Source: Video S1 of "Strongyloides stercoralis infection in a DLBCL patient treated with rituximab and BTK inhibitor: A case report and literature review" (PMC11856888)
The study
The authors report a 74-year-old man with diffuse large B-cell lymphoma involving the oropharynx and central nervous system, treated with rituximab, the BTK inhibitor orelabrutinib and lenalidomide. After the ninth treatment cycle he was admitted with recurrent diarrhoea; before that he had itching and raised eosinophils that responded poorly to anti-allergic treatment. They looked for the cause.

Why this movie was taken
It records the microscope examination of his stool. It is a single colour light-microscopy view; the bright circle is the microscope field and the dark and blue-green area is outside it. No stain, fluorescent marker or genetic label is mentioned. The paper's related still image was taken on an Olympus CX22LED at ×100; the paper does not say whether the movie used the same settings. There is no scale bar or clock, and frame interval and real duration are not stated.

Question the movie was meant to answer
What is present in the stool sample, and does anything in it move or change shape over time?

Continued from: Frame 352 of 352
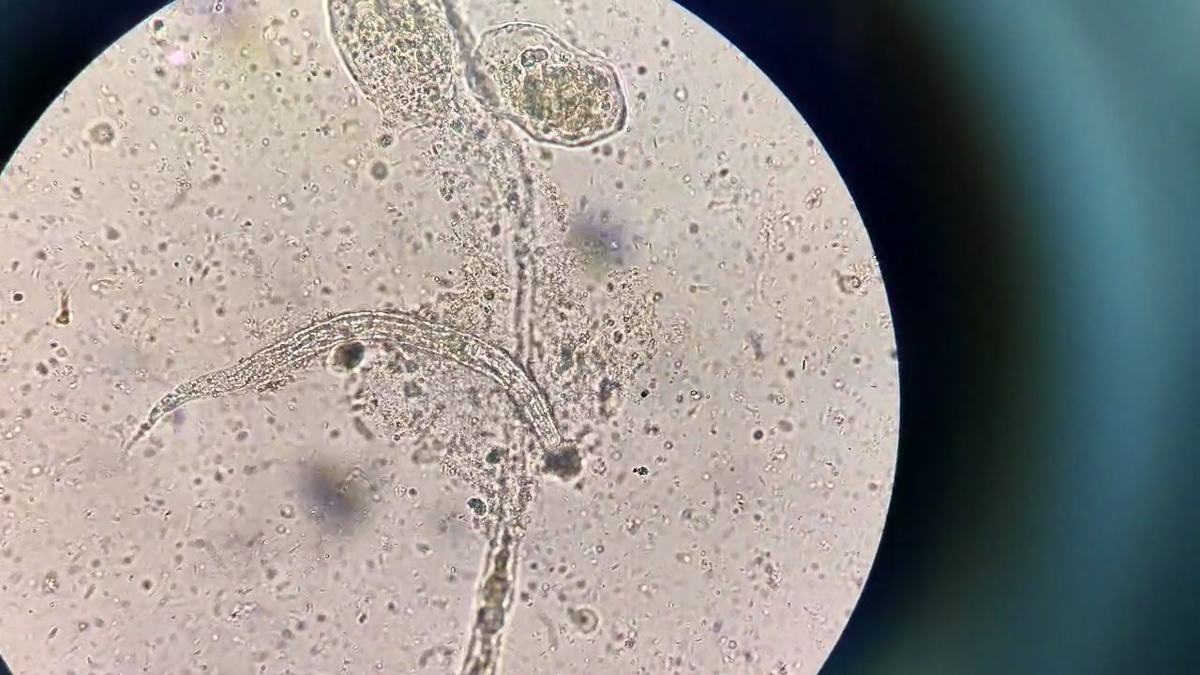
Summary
A nematode larva bends by shortening longitudinal muscle on one side while the opposite side relaxes, against a pressurised body cavity and elastic cuticle. Those mechanics are known from other nematodes; here only the bending is visible. No clock is given, so times are frame numbers.

The larva began as a C (frame 1) and tightened it through about frame 22. By frame 68 it had reversed to a shallow S, with its tail swung outward, and around frame 86 its probable head first touched the large dark particle. Between frames 110 and 142 the tail hooked inward and uncurled again while the head dipped and levelled. The larva carried three alternating bends at frame 186, a rear hook at 230 and the opposite posture at 274. Between about 303 and 314 its arch moved from behind the head to mid-body while the counter-curve shifted toward the tail. After quick tail beats it straightened, and by 352 one broad arch ran along most of the body, with the head at the particle again. The larva made no clear head-first progress. Most surrounding debris stayed still, but a small dark body was repeatedly nudged by up to most of a body width, and a debris tuft rode on the rear cuticle throughout.

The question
The movie answers clearly that something moves and changes shape: a living nematode larva lies among undigested food, probably including plant residue, and bacteria-sized particles. Frames 1, 68, 130, 274 and 352 show its C, S, hooked, sharply bent and arched postures, while the sacs, strand and large dark particle keep nearly the same arrangement, which rules out drift or flow as the cause.

The identity of the larva is answered only partly. A larva in stool with eosinophilia and weakened immunity makes *Strongyloides stercoralis* the leading suspicion. Its body is about 6% as wide as long, tapers to a fine tail, and has a pale front stretch, probably the oesophagus, ending about 27% of the way back. First-stage *S. stercoralis* larvae average 6.9% and 30%, whereas autoinfective filariform larvae are slimmer, at 4.1%, with an oesophagus of 42–52% [PMC11784425]. This favours a first-stage larva, but the mouth cavity, the detailed shape of the oesophagus and the genital primordium are not resolved. Hookworm or a free-living contaminant remains possible, and the movie cannot show that the larva caused the diarrhoea. The larva spans about 0.55 of the field's diameter; if the field were about 2 mm wide, as I would assume at ×100, it would be over 1 mm long, far above the 0.18–0.24 mm of that stage, so the movie was probably taken at higher magnification than the still.

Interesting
First, the probable head stays in a small region beside the strand and dark particle while the tail sweeps widely (frames 68–352). Debris may hinder the head, or watery stool may give too little grip. I am confident of the contrast, unsure of its cause. Tracking larvae in clean saline, thicker fluid and debris would test this.

Second, one bend clearly moves tailward (frames 303–314), but at other times a bend merely tightens and relaxes in place (24–110 and 327–332), and the final arch (343–352) could be separate head and tail bends. The larva may switch between undulation and flexing in place. My confidence is moderate, because the curvature rests on hand-traced outlines; denser tracing of time-stamped video, with the adherent tuft as a body landmark, would separate these.

Third, the probable head meets the same particle repeatedly (about frames 86, 150–200, 266–303 and 343–352). This could be chance within a limited swing, or touch- or odour-guided probing. Chance seems likelier. Comparing contact frequency and duration for inert beads and stool particles, across many larvae, would test it.

